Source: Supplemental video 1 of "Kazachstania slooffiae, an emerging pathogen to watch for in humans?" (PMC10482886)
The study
The authors describe a yeast, Kazachstania slooffiae, obtained from an oesophageal biopsy of an 80-year-old man with long-term dysphagia. They identify it by mass spectrometry and ITS sequencing, look at its cells under the microscope and test its susceptibility to antifungal drugs.

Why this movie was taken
To follow cells of this isolate over time in two culture media. RPMI is the medium of the standard EUCAST antifungal susceptibility protocol; Sabouraud is a general medium for fungi. There are two panels side by side: Sabouraud on the left, and RPMI supplemented with 2% glucose and buffered at pH 7 with MOPS on the right. The caption gives 30 °C, probably for both panels. The images are greyscale, and no stain or fluorescent marker is mentioned. The type of microscopy and the interval between frames are not stated. A clock printed in each panel runs from 00:00 to 18:00 h. Scale bars 25 µm. No drug treatment is mentioned.

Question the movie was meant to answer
How do the yeast cells behave over time in each of the two media, and do the media differ?

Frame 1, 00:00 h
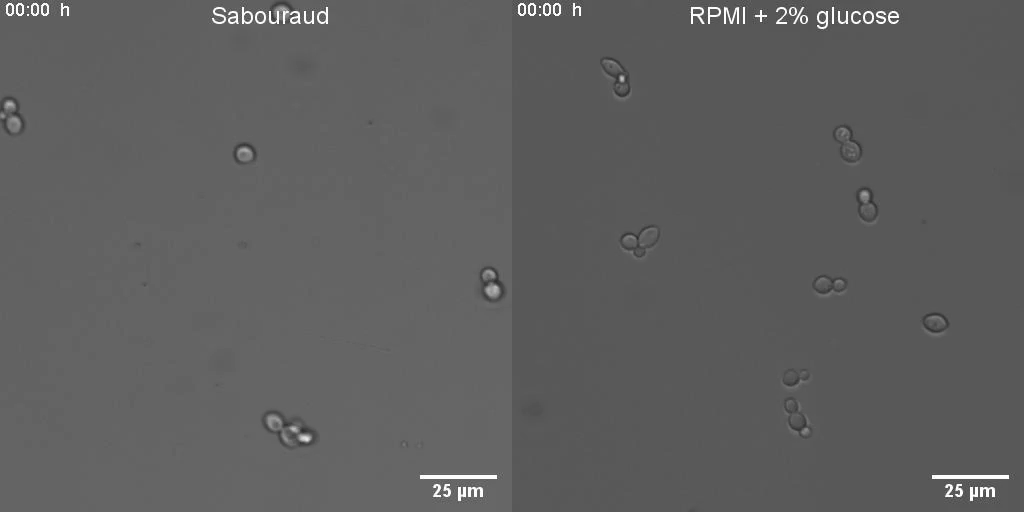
The organism is *Kazachstania slooffiae*, a budding yeast of the *Saccharomyces* family known mainly from the pig gut. In related budding yeasts, a cell that has gained enough size and nutrients commits to a cycle and polarises actin and secretion to one spot on its surface. New wall and membrane delivered there build a bud, a nucleus passes through the neck, and a septum then separates daughter from mother. Bud emergence, bud enlargement and rising cell number therefore report growth. The experiment asks how well two media sustain this: peptone-rich, usually mildly acidic Sabouraud, and defined RPMI with extra glucose, held at pH 7. Poor growth in RPMI would matter because susceptibility tests depend on it.

At time zero both populations are sparse, with cells about 5–8 µm long. Sabouraud holds a rounded unbudded cell, mother–bud or undivided pairs, and a small cluster. In RPMI most cells carry buds or remain attached to partners, ranging from small buds to nearly mother-sized ones, so the inoculum is probably unsynchronised. Some RPMI cells are oval or lemon-shaped, but no hyphae are visible. These differences at the start cannot be credited to the media, and the brighter Sabouraud cells may simply reflect focus. One frame cannot show which buds are growing.

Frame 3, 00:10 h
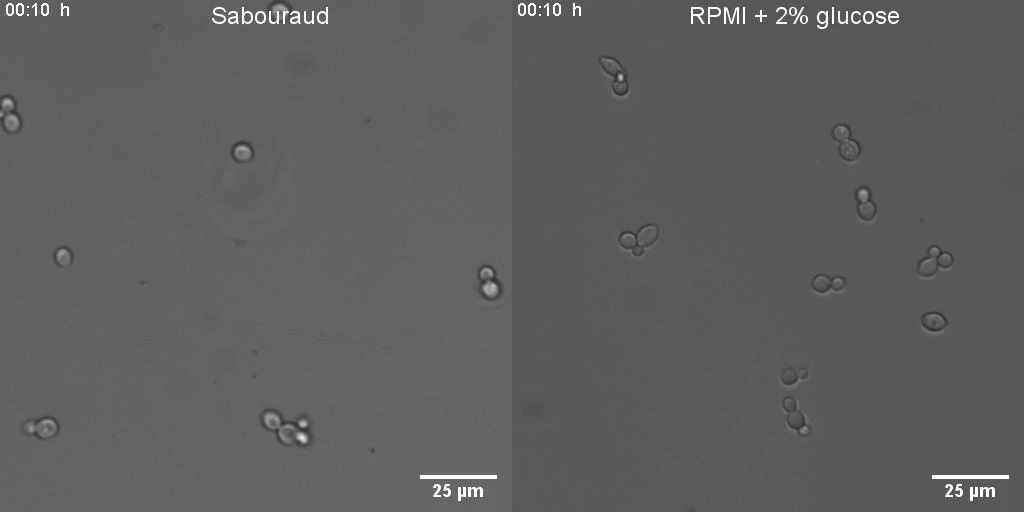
The yeasts are still settling, and neither population has measurably grown. Three arrivals raise the count: a single oval cell and a budded cell in Sabouraud, and a three-cell group in RPMI. They appear fully formed in empty areas tens of micrometres from most neighbours. Division cannot explain this, because a daughter forms attached to its mother and, in related yeasts, a cycle takes well over an hour. These cells are non-motile and denser than medium; a 5 µm yeast typically sinks about a micrometre per second, so they probably dropped from the fluid above. The faint, broad ring beside the lone Sabouraud cell may be another still sinking.

Cells already present keep their sizes, and their buds show no clear enlargement. In the Sabouraud cluster, two small bright bodies are now distinct, more likely through tilting or settling than new budding. Early counts therefore mix arrival with growth; tracking individual buds will be a fairer comparison of the media.

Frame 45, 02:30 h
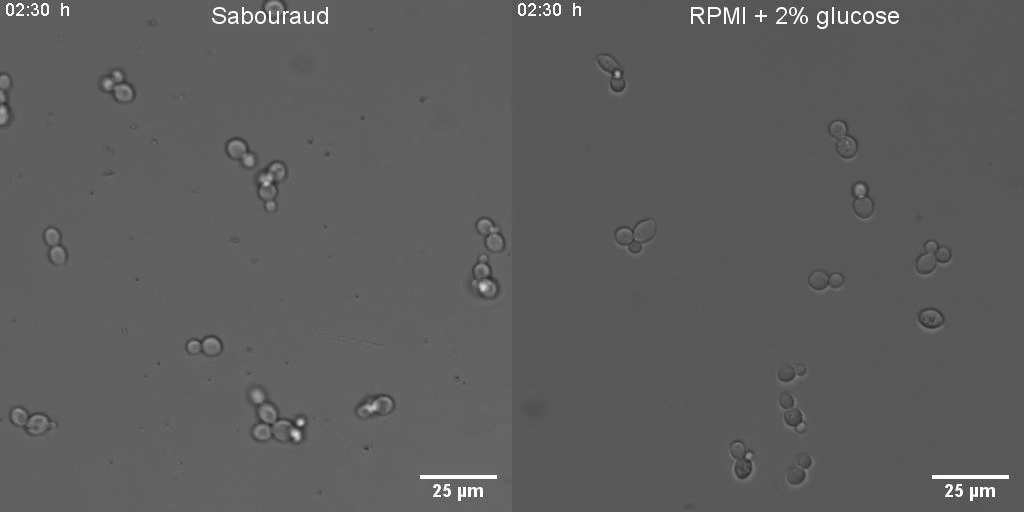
The Sabouraud yeasts have left lag and are budding, while RPMI cells start no new bud even though some slowly enlarge. In Sabouraud, a lone oval cell puts out a tiny bud by about 00:50 that is close to its mother's size by 02:00. Two other single cells bud by about 00:50 and 01:40, and the cluster adds two buds. One mother starts a new bud opposite its enlarged daughter, so it has probably entered another cycle while the two stay attached. This staggered timing fits an unsynchronised inoculum.

In RPMI, the unbudded oval cell stays unbudded and keeps its size, but the mother of an isolated pair swells from about 6.1 × 5.5 µm at 00:40 to 6.4 × 5.9 µm. A block before bud emergence, with some growth continuing, fits better than a complete stop. Neutral pH, which weakens the proton gradient yeasts use for uptake, missing nutrients or slow adaptation could explain it; these frames cannot separate them. Settling adds whole groups in both media, until about 01:00 in RPMI.

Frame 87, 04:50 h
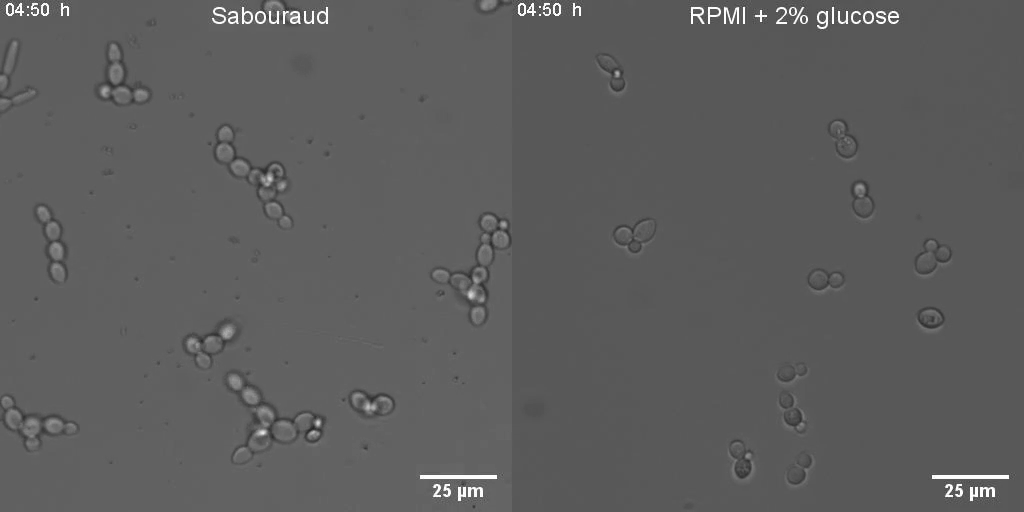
The Sabouraud yeasts are now in sustained multiplication, and daughters have become mothers while still attached. In an isolated pair, mother and daughter both bud by about 03:00 at the ends farthest from their junction, some 130 minutes after that daughter emerged, making a row of four similar-sized cells by 04:50. Elsewhere, a side bud that comes into view by 02:30 carries its own bud by 04:00, so a daughter may manage it sooner, unless it first grew out of focus. Repeated polar budding with delayed septum digestion would explain the branching chains, though still medium may also keep separated cells together. At the field edge, two narrow outgrowths appear from about 03:10 on rounded cells and reach roughly 10 µm. They look like elongated buds, and this species is known to form pseudohyphae (PMC7922399).

In RPMI no new bud appears, but several cells keep enlarging. The isolated pair's mother reaches about 6.6 × 6.2 µm and the three-cell group's mother about 7.9 × 6.3 µm, while a neighbouring pair and the oval cell hold their size. Budding is blocked more completely than growth, so the enlarging cells are probably alive; the others remain uncertain.

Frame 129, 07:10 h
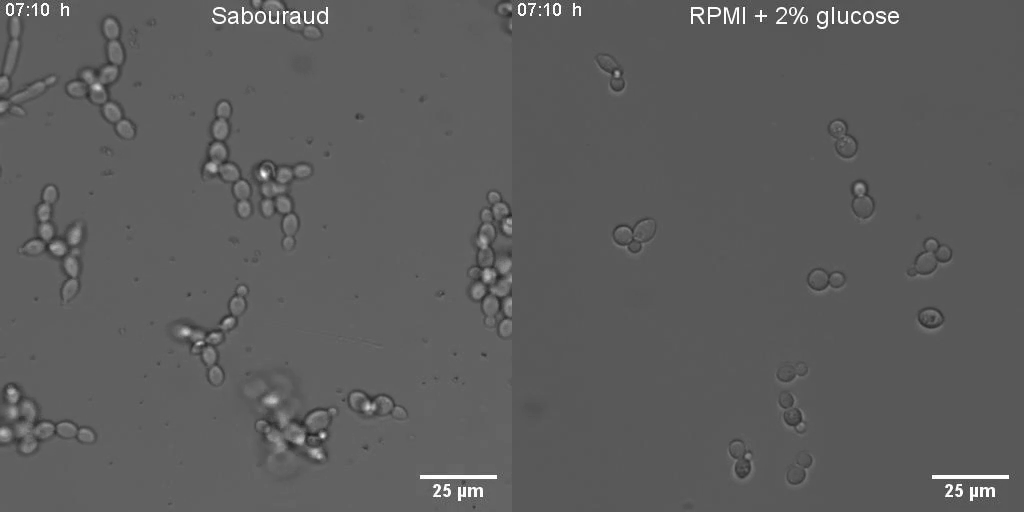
The Sabouraud yeasts keep multiplying by staggered budding, and one RPMI cell has finally started a new bud. The isolated Sabouraud row of four buds first beside a middle cell, by 05:00, then at both ends and again in its middle by about 05:20. It holds eight cells well before 07:10, when the next tiny buds appear, so this lineage repeats roughly every two hours. A neighbouring pair lags, producing its first new bud around 05:30. Other chains tilt out of focus and swing as units, favouring cells held by undigested septa or shared wall over loose crowding; pressure from growing buds probably tips them. The elongated outgrowths at the field edge now show constrictions and a bud-like tip, which fits elongated buds better than true hyphae.

In RPMI, the mother of the three-cell group puts out a bud opposite its older ones, visible by about 05:30 and still small at 07:10. This mother had enlarged for hours first, which fits a cell slowly growing toward the size or reserves needed to commit. Some neighbours enlarge too without budding.

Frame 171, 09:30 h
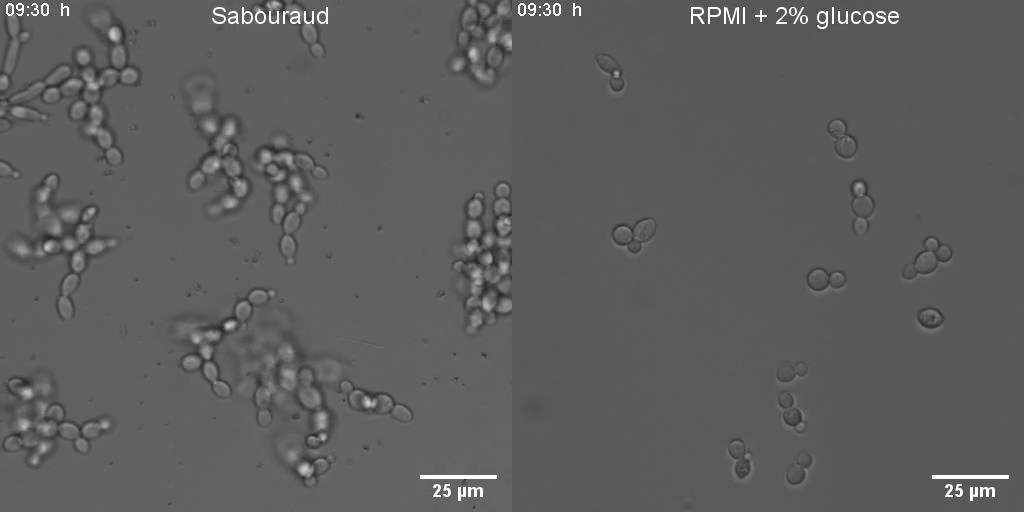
A second RPMI cell has left its long pause. The mother of one pair starts a bud at the pole opposite its older daughter, faintly visible from about 07:10, distinct by 07:30 and about 6.5 × 5 µm by 09:30. The three-cell group's bud, which began earlier, is only about 5 × 4 µm, so cells differ in how fast they grow as well as when they restart. No other group buds, though a few of their cells keep enlarging. Both mothers grew for hours before budding, the pair's from about 6.0 to over 7 µm long, while their older attached "buds" stayed small. Those were probably finished daughters, so the pause came before a new cycle rather than during bud growth.

In Sabouraud, chains thicken into branched, out-of-focus clusters as growth spreads upward. One small terminal bud nears its mother's size by about 08:20, meeting a neighbouring group, then swings away with its cluster, so contact brought no lasting adhesion. That neighbour lags, adding one small bud from 07:50, so even rich medium leaves marked cell-to-cell differences.

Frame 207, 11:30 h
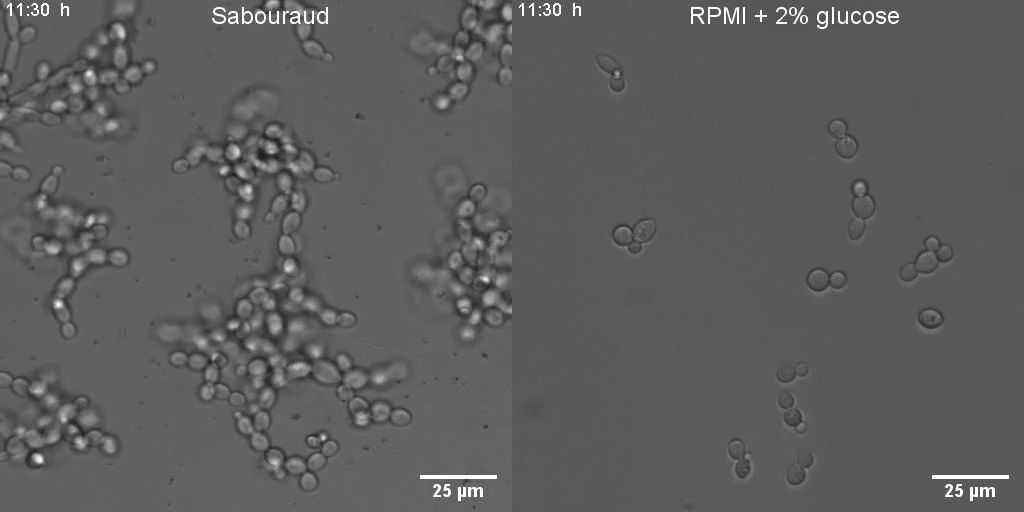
The two RPMI cells that re-entered the cycle keep growing, but slowly. The three-cell group's bud goes from about 5 × 4 to 6 × 5 µm. The pair's bud lengthens from about 6.5 to 7.7 µm, but much of this comes at about 10:50 when it tips down into focus and narrows. In Sabouraud, a tiny terminal bud grows to nearly its mother's size between 09:30 and about 11:10, whereas the RPMI buds are four and six hours old and still smaller than their mothers. RPMI therefore seems both to delay entry into a cycle and to slow wall and membrane growth afterward. No third group starts a bud.

In Sabouraud, two neighbouring clusters meet by about 10:10. Out-of-focus branches in the large cluster below then tilt down into focus from about 10:30, and by 11:30 the colonies touch. Growth and toppling explain this without active aggregation; whether the cells stick together is unclear.

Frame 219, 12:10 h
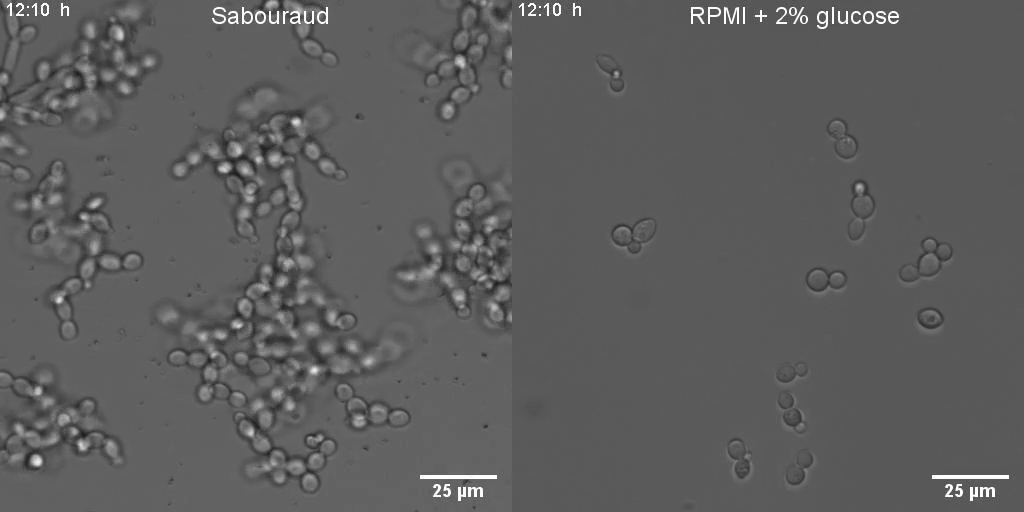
The Sabouraud colonies are rearranging faster than they are dividing, as crowded growth shifts whole branches. In the large lower cluster, a branch of big oval cells loses focus mostly between 12:00 and 12:10, probably tilting up into the fluid. The short chain that seemed to touch it stays in place and in focus, so at least here contact brought no firm adhesion. The branch's cells move as one unit, which again suggests persistent mother–daughter connections rather than aggregation. Side branches of neighbouring clusters also swing, so cells coming into focus cannot be counted as new. The upper and lower clusters still meet, but overlap alone does not show that they are bound. Growth continues meanwhile: a tiny bud tipping one upper branch enlarges modestly.

In RPMI, no group visibly starts a bud, and the two late buds change too little in 40 minutes to measure confidently. The budded three-cell group's mother turns by 12:10 with its daughters and new bud still attached, so joined cells hold together here too, and their junctions flex.

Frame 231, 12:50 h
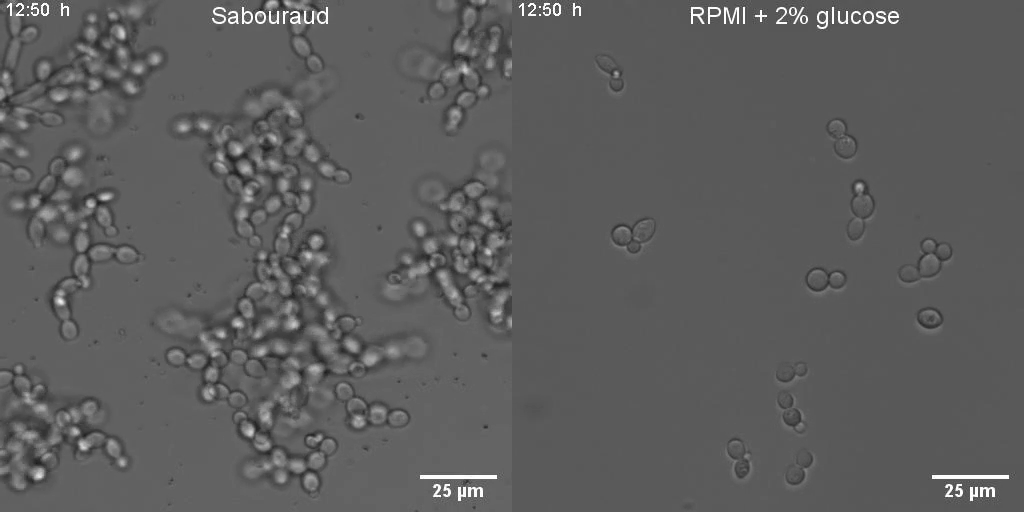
The Sabouraud yeasts are still starting and enlarging buds, even though their branches are now crowded. At the lower tip of the upper cluster, a bud grows from roughly 2 to 3 µm across. In the chain beside it, a side-branch cell's pointed end becomes a distinct round bud, and a terminal cell shows a tiny projection by 12:50, probably a new bud. Secretion is therefore probably still delivering wall and membrane to these sites, with no sign yet that these cells have exhausted their nutrients. Neighbouring cells without visible buds show that the cycles remain staggered.

Movement is much faster than this growth: one arm of the upper cluster swings as a unit and loses focus mostly between 12:10 and 12:20, then holds its new position. That stepwise shift fits a crowded branch slipping to a new resting place, with its cells still joined.

In RPMI, no new bud is visible and the groups remain essentially unchanged, so the contrast between media persists.

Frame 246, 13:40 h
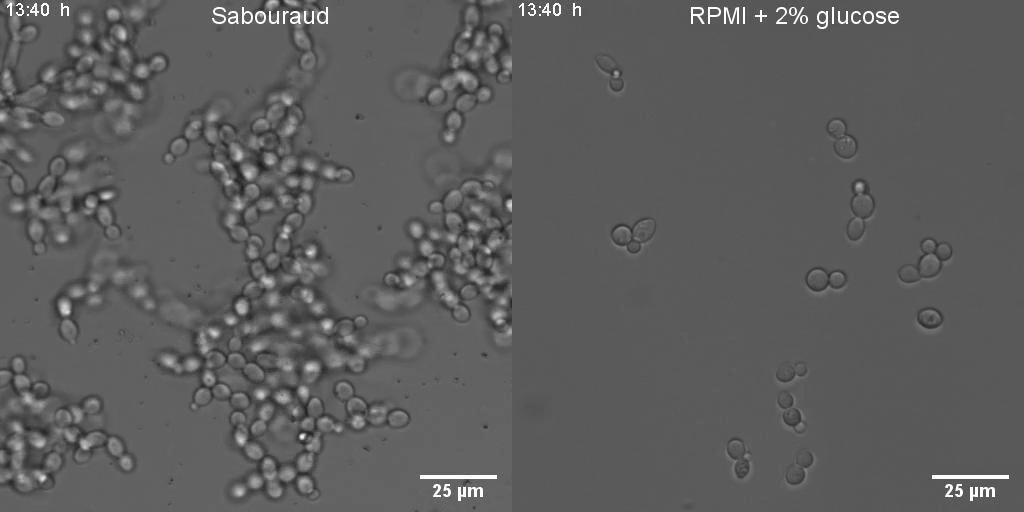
The Sabouraud yeasts keep adding buds, and the resulting crowding lets whole chains pivot abruptly. In the branched chain, the terminal projection suspected at 12:50 is a distinct bud by 13:00 and is larger by 13:20, confirming a new cycle; another small bud appears near the junction behind it. Between 13:20 and 13:30 most of this chain loses focus together, while the cells at its lower end stay in place and in focus. It has probably tilted up around that end, still joined by septa or shared wall. The neighbouring cluster's bud, which lay against the chain's upper cell, stays behind, again arguing against firm adhesion between groups.

An arm of the upper cluster does the reverse, coming into focus mainly between 13:00 and 13:10 with a small terminal bud that then enlarges. Cells appearing low in the lower cluster may likewise be rotating into view.

In RPMI, no new bud is visible and any enlargement is too small to measure.

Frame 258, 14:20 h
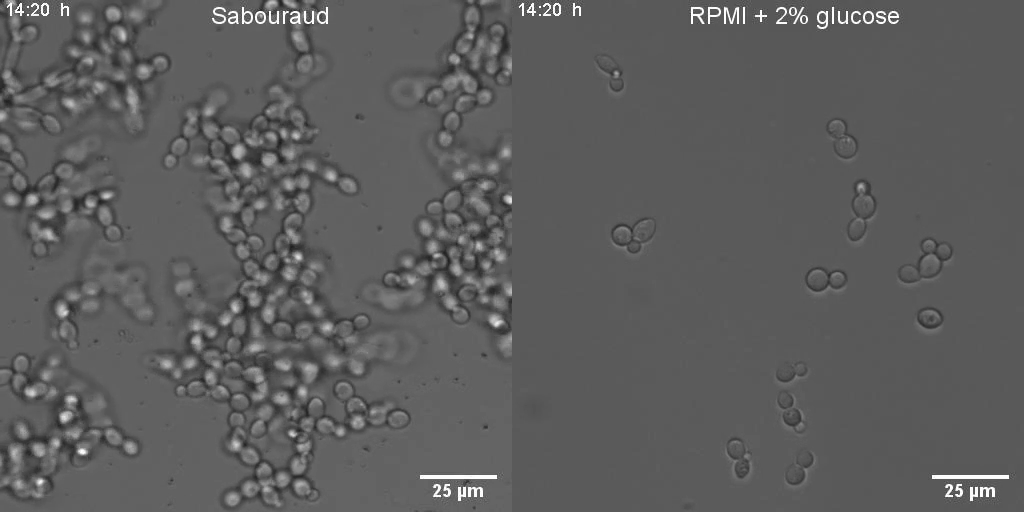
The Sabouraud yeasts are still budding, and their growing clusters keep pushing and rolling their own branches. At the near edge of the lower cluster, a terminal oval cell carries a bud that enlarges from about 2 to 3 µm. Mother and bud swing together toward horizontal, mainly after 14:00, without parting, so the neck, or a septum not yet digested, holds them under load. The tilted chain nearby also keeps a small bud at its focused end.

That chain's blurred far arm had seemed to reach the lower cluster. From 13:50 onward, a blurred branch beside it swings upright and a gap opens, so the two were probably overlapping at different heights rather than bound. In the neighbouring lower colony, a branch drops out of focus mostly between 14:00 and 14:10, much faster than budding could change it.

In RPMI, no group starts a bud and the unbudded oval cell stays unbudded; slight rocking of one group is not growth.

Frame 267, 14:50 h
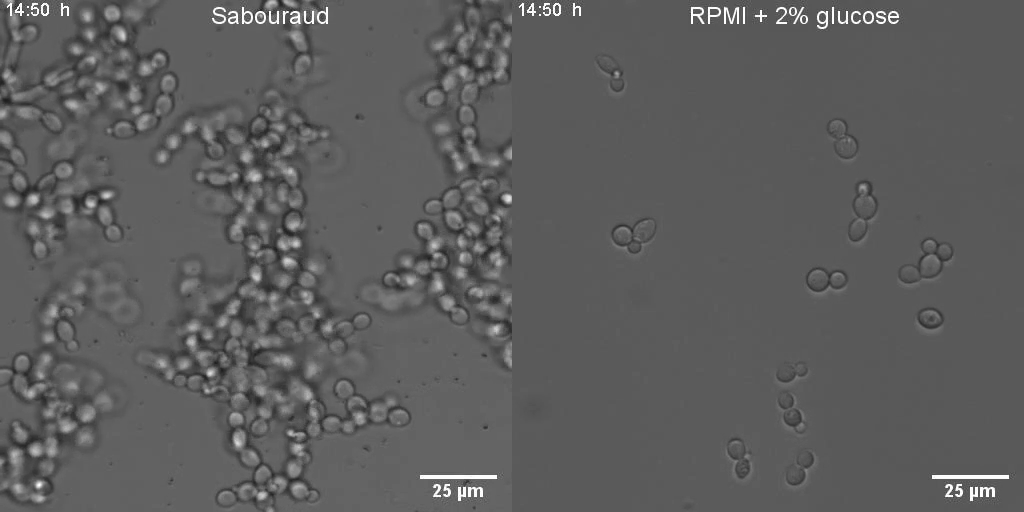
The Sabouraud yeasts keep building wall at bud sites while their joined branches roll and topple. At the edge of the lower cluster, the terminal bud followed earlier enlarges from about 3 to 4 µm, still attached to its oval mother. Far faster, a chain of at least four near-full-sized cells comes into focus beside the upper-left colony by 14:30. A blurred branch there disappears, so the chain probably swung down rather than divided into existence. Arms of the central upper cluster and the lower-left colony lose focus in the same period.

Between 14:40 and 14:50 the central upper cluster rolls: its left side shifts inward, one arm blurs and a budded row becomes sharp. The lower cluster's outer chains hardly move, so any link between the clusters yields or pivots. Growth pressure or unstable weight could drive such slips.

In RPMI, no bud starts or measurably enlarges.

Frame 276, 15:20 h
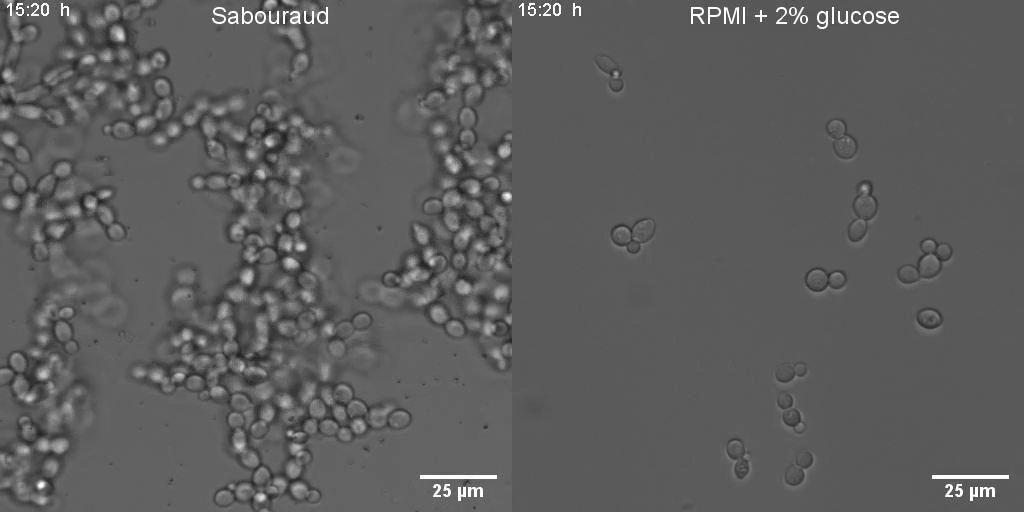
The Sabouraud colonies mainly rearrange over this half hour, as crowded branches pivot under their own growth or weight. Between 15:00 and 15:10, an arm of the central upper cluster swings toward the upper-left colony and now abuts its terminal chain, adding another contact that need not mean adhesion. In the same step the right-hand colony turns, and its lower terminal pair stays joined as both cells come into focus. Blurred cells over the lower-left colony then largely vanish by 15:20, probably as that branch tips away. A three-cell branch beside the lower cluster hardly moves, so these are local slips rather than stage drift.

Such turning hides cell division: extra cells in the lower cluster's side chain may have rotated into view. One right-hand edge cell now shows a pointed tip, either an emerging bud or a tapered pole turned into profile.

In RPMI, no group starts a bud or measurably enlarges one.

